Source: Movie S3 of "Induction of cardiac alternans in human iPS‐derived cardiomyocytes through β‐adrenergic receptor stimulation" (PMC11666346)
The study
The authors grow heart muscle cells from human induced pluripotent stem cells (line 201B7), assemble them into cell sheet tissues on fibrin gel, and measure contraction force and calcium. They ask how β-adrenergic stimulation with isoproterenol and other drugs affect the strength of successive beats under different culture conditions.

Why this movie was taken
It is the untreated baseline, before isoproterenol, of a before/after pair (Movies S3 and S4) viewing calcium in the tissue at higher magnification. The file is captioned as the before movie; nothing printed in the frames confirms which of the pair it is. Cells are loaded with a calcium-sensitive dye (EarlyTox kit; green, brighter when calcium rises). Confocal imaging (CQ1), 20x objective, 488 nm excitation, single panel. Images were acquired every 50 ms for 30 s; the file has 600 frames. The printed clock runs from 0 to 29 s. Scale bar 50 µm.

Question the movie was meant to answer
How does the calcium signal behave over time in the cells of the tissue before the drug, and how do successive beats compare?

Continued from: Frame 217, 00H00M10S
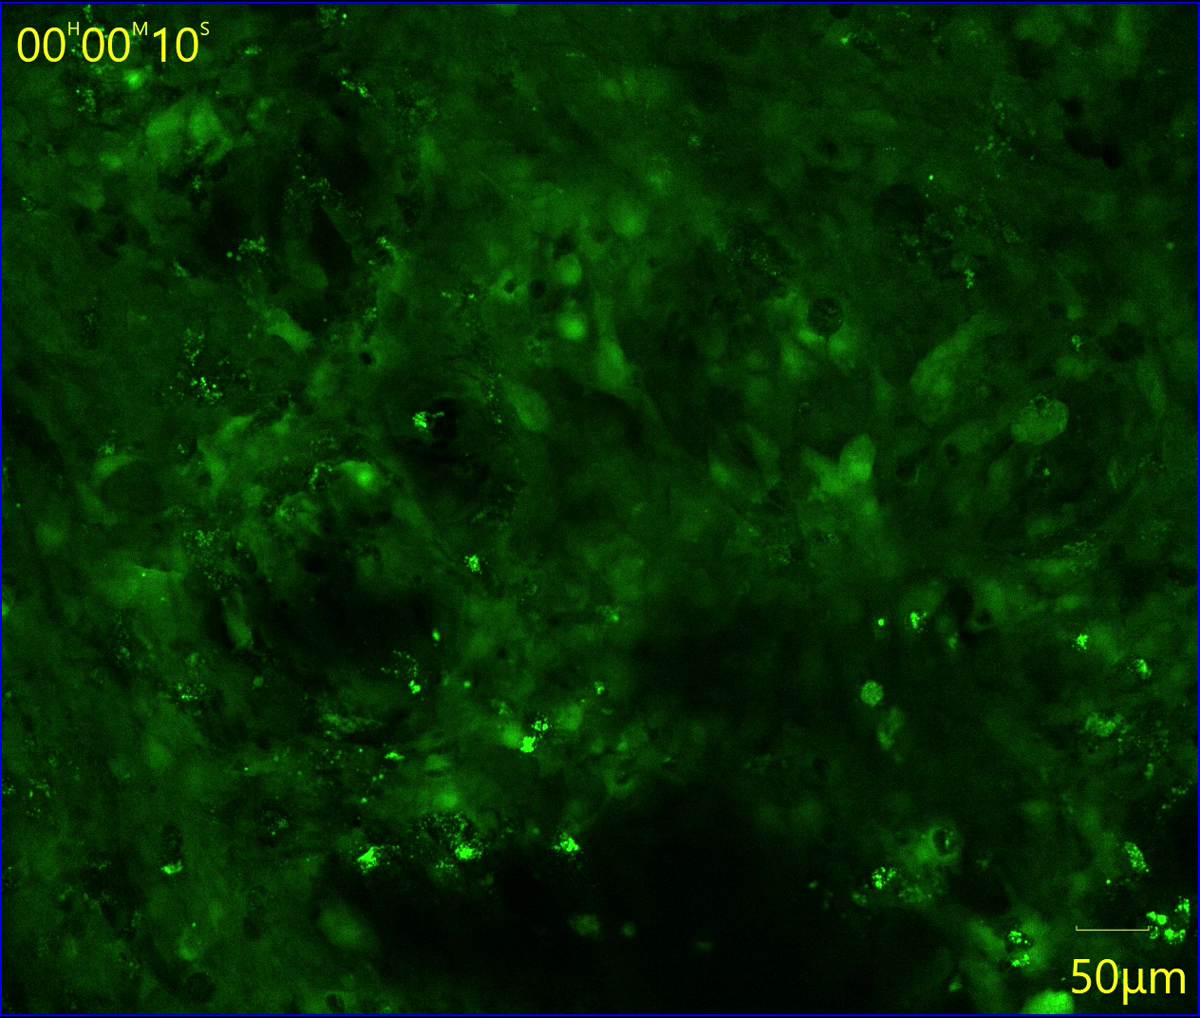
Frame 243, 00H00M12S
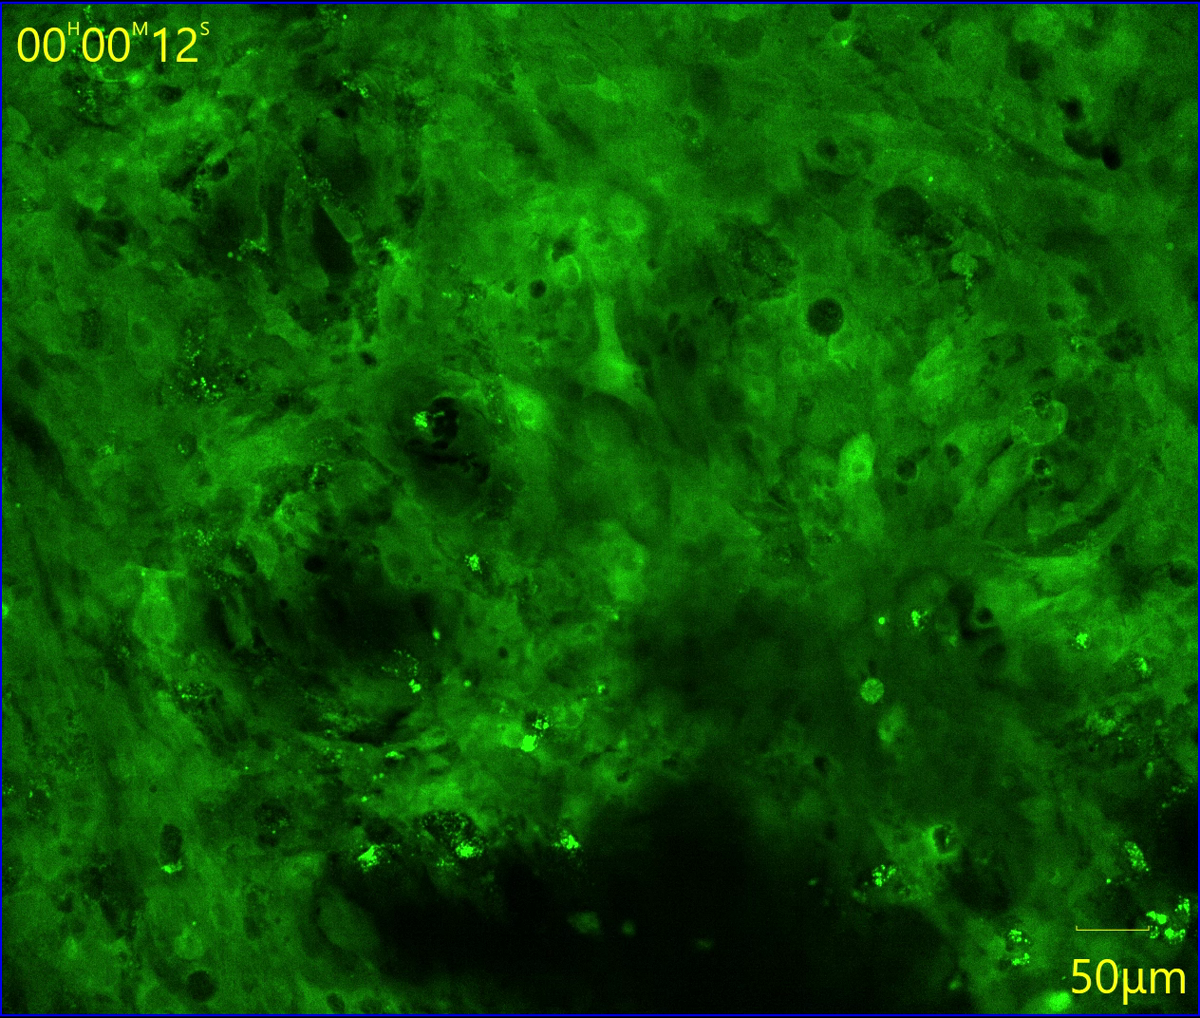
The cardiomyocytes finish clearing their sixth calcium transient, rest, and fire a seventh about two seconds after the sixth. The cytosol falls from its shoulder to near its floor within a quarter second, again a steep late drop, and nuclei-sized spots fade over the next quarter second. The sheet then stays quiet for more than half a second, with no cell-wide flashes to suggest extra beats or spontaneous store release, then lights within about 0.1 s, too fast to show where activation began.

This frame catches the beat at its peak. Cytosol glows around darker nuclei in many cells, and several round spots that were conspicuous during the preceding decay no longer stand out, so nuclear calcium probably lags in the same cells on both rise and fall.

Granule clusters at the gap's edge shift by nearly 2 µm at the flare, so the tissue is contracting, and more than threefold further than in the second beat (about 0.5 µm). The calcium peak is about 1% smaller than the sixth. Growing movement therefore does not come from larger transients.

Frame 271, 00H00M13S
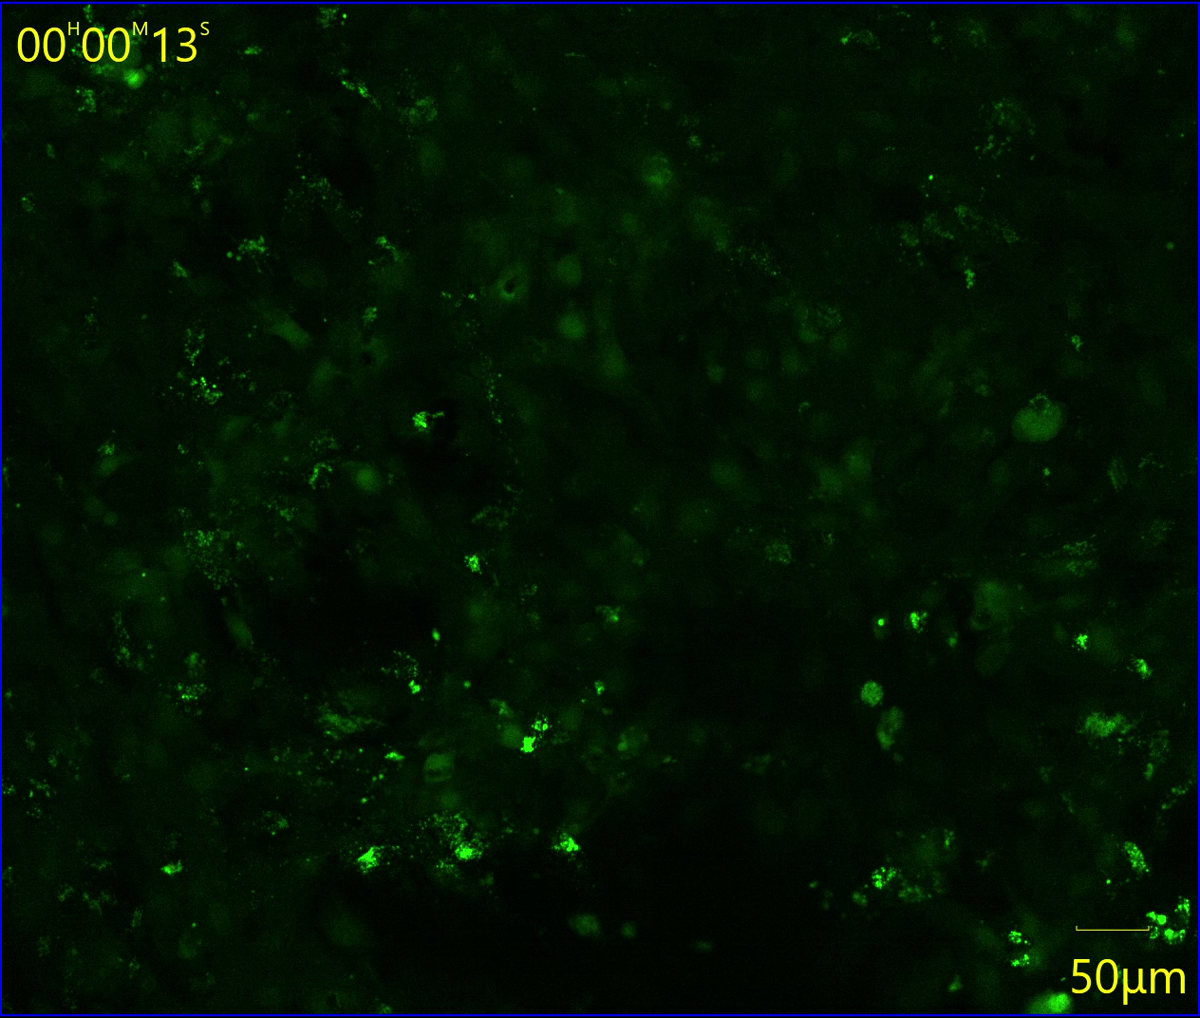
The cardiomyocytes clear their seventh calcium transient and return to rest, with no eighth beat yet. This beat shows the whole decay in sequence: cytosolic signal drops within the first quarter second, declines slowly for roughly half a second, then collapses almost to its floor within the next quarter second. The sixth beat's spike-and-shoulder shape thus recurs, which supports brief triggered release followed by sustained calcium entry balanced against SERCA and the exchanger until repolarisation. The tissue's movement is essentially over half a second into the beat, so it does not sharpen the final collapse.

Several round nuclei-sized spots near the centre emerge as the cytosol dims, then fade slowly over the last third of a second. Both cells of the central pair stand out after the sheet has started dimming, again peaking late. A large rounded cell, rim-lit at the previous frame, now glows throughout against the dark sheet. It reaches its own resting level as promptly as the sheet does, so it probably holds more dye or more resting calcium rather than clearing slowly. The sheet shows no extra flashes, and decay timing resembles earlier beats.

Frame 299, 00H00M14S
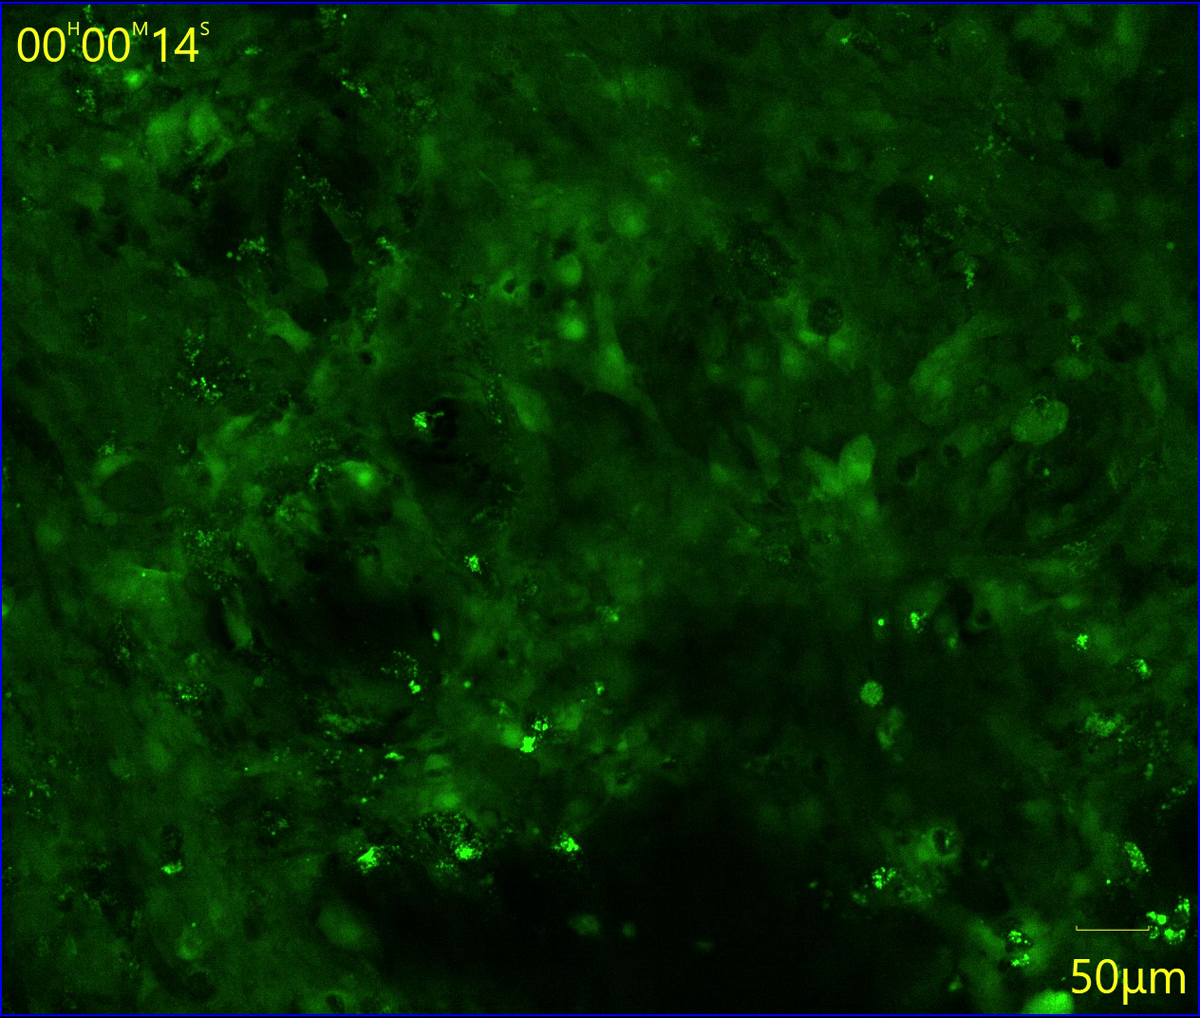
The cardiomyocytes rest for about half a second, fire an eighth calcium transient about two seconds after the seventh, and are now on its shoulder. The sheet shows no stray flashes before it lights, almost everywhere within about 0.1 s, so this again looks like coupled activation rather than spontaneous store release. Cytosolic signal then drops sharply over the next quarter second and only slowly over the following half second. The spike and shoulder repeat well, and the eighth peak is about 1% smaller than the seventh, continuing a slow, even decline with no strong-weak pattern. Bleaching of the dye is the likely cause, since non-beating debris also dims.

Two nuclei-sized spots near the centre stand out once the cytosol dims, and the central pair stays prominent early in that decline, preserving their late timing.

The large rounded cell glows through the rest, yet also brightens with the beat, gaining about two thirds as much as its neighbours. It may cycle with the network from a higher resting signal, or be lit partly by cells above and below. Another rounded, granular cell stays dark inside the flaring sheet, probably uncoupled or non-muscle.

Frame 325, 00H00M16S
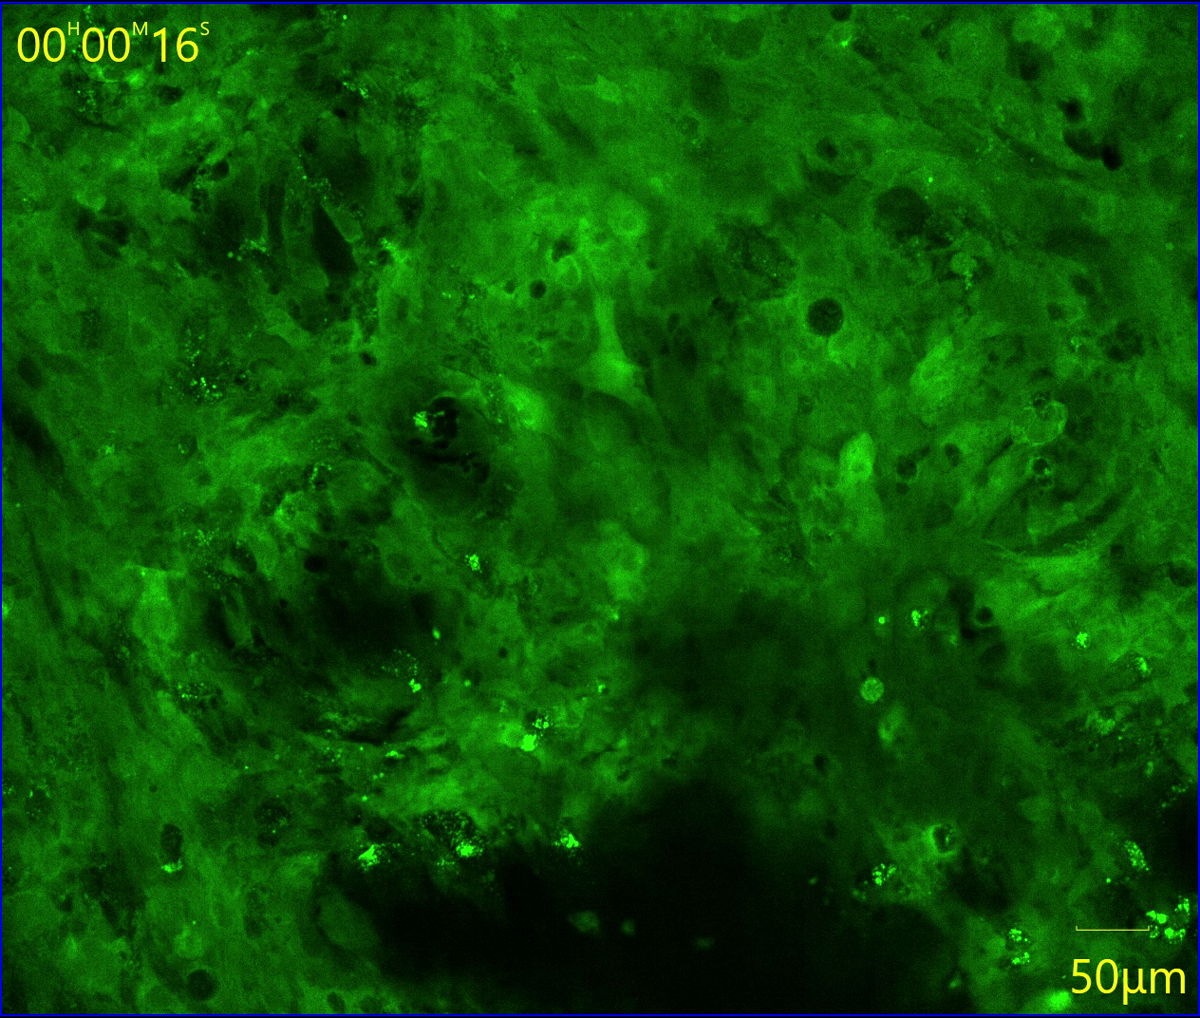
The cardiomyocytes finish clearing their eighth calcium transient, rest, and fire a ninth about two seconds after the eighth. Cytosolic signal falls from its shoulder to near its floor within a quarter second, the same steep late drop as before. Nuclei-sized spots near the centre linger, then fade over roughly the next half second. The sheet stays dark for most of a second with no stray flashes, then lights within about 0.1 s. The stores therefore probably refill without visible leak, and coupling still brings the cells up together.

This frame catches the peak: several central spots that glowed on the previous shoulder are now dim centres inside lit cytosol, again fitting delayed nuclear calcium. The large rounded cell again brightens inside as well as at its rim, with the same timing as the sheet.

The ninth peak is 1-2% smaller than the eighth, so neither timing nor peak height alternates between beats. The contraction keeps growing all the same: granules at the gap's edge now shift about 2.6 µm, roughly five times their movement in the second beat. The link between calcium and movement is changing, rather than the calcium itself.

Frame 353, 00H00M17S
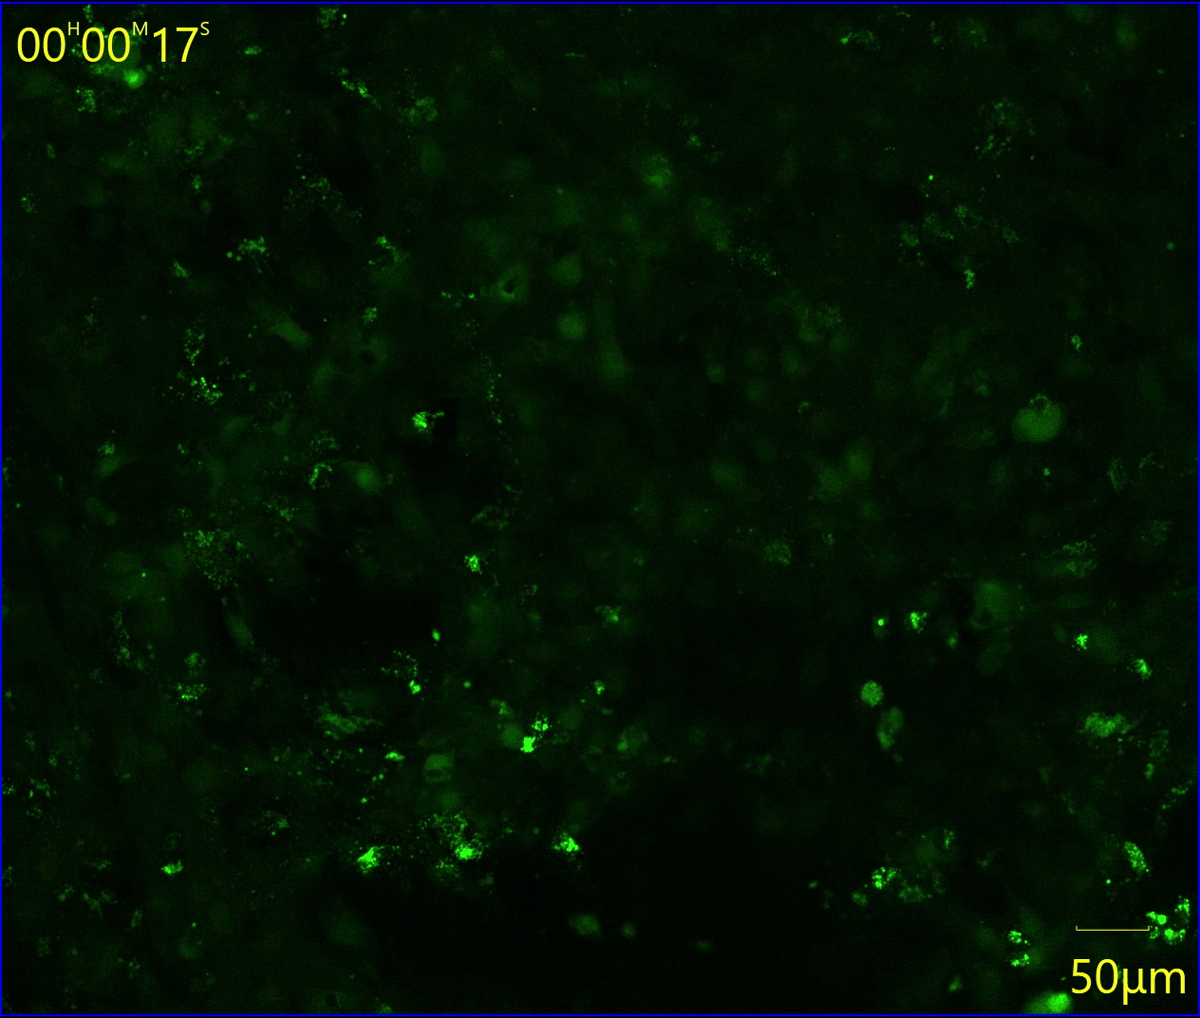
The cardiomyocytes clear their ninth calcium transient and return to rest, with no tenth beat yet. Cytosolic signal falls within the first quarter second, declines slowly for about half a second, then collapses almost to its floor within the next quarter second. This close match to the seventh beat's decay suggests that triggered release, lingering calcium entry and removal by SERCA and the exchanger are balanced much as before.

The central pair and two nuclei-sized spots again stand out as the surrounding cytosol dims. The pair fades with the late collapse, whereas the spots outlast it, which fits slow nuclear clearance.

The dark rounded, granular cell inside the flaring sheet now shows a faint glow, at least matching its resting neighbours. It therefore seems to hold dye while barely joining the transient, strengthening the uncoupled or non-muscle reading. The large rounded cell also stays lit through the collapse. No extra flashes appear in the quiet sheet.

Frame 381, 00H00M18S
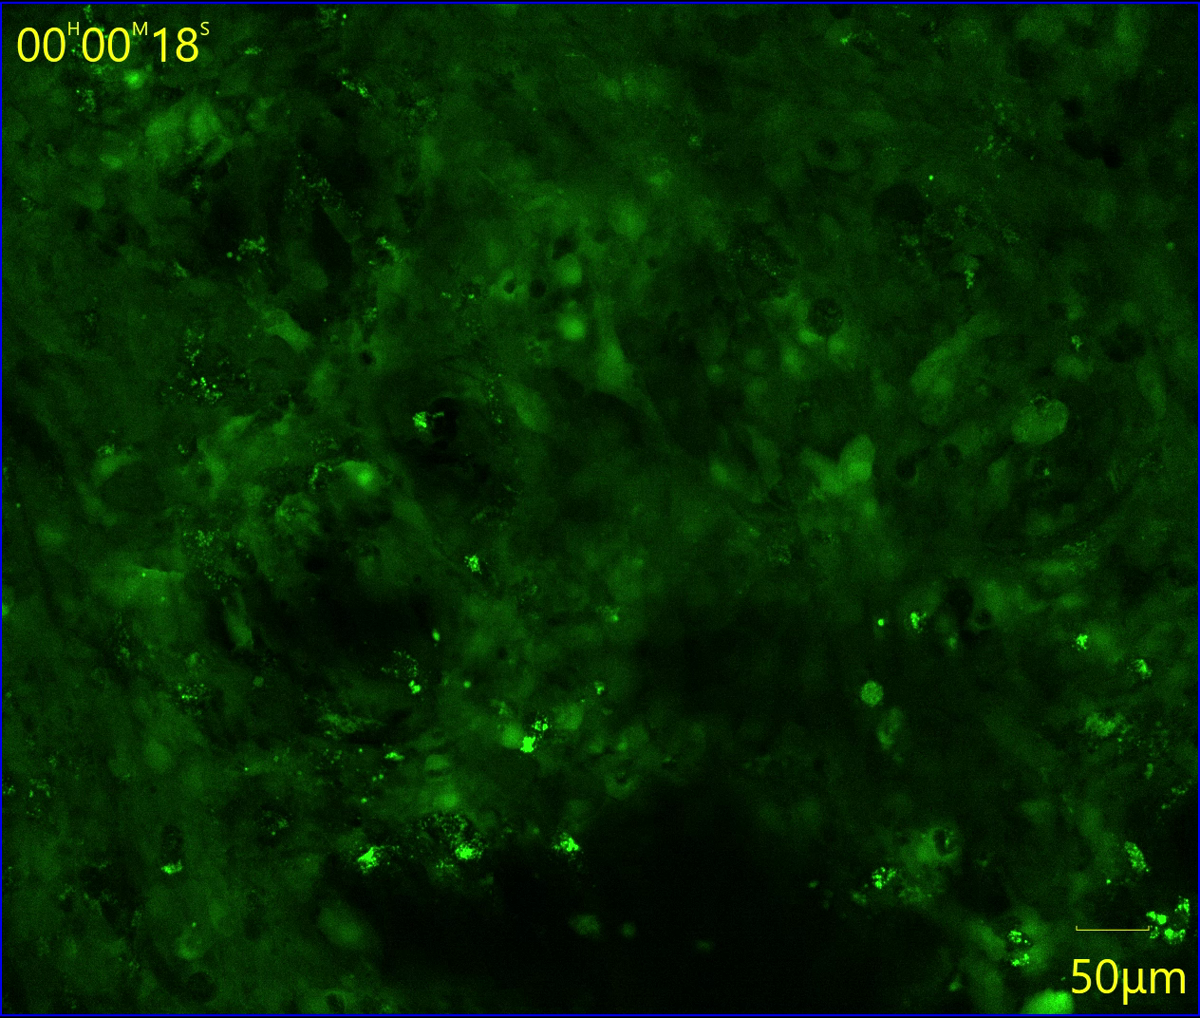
The cardiomyocytes rest for nearly half a second at their calcium floor, fire a tenth transient about two seconds after the ninth, and are now on its shoulder. No part of the sheet flashes before it lights, almost everywhere within about 0.1 s, so the shared rhythm and coupling hold. Cytosolic signal then drops sharply over the next quarter second and only slightly over the following half second. The spike and shoulder repeat much as before and the peak is about 1% smaller than the ninth, so release and removal recover similarly between beats.

Single cells depart from this. The cell beside the granule-speckled one, which flared late in the fifth beat, does so again as a front crossing it after the sheet has peaked. The round cell that flared in the sixth beat flares again too, and a small cell near the gap shows a brief second peak. Such local waves suggest that a few cells release extra calcium on some beats only, probably where stores are fuller or coupling is weaker.

The two nuclei-sized spots near the centre again emerge as the cytosol dims. Several smaller dark holes stay dark along the shoulder, so they are probably vacuoles. The dark granular cell again sits out.

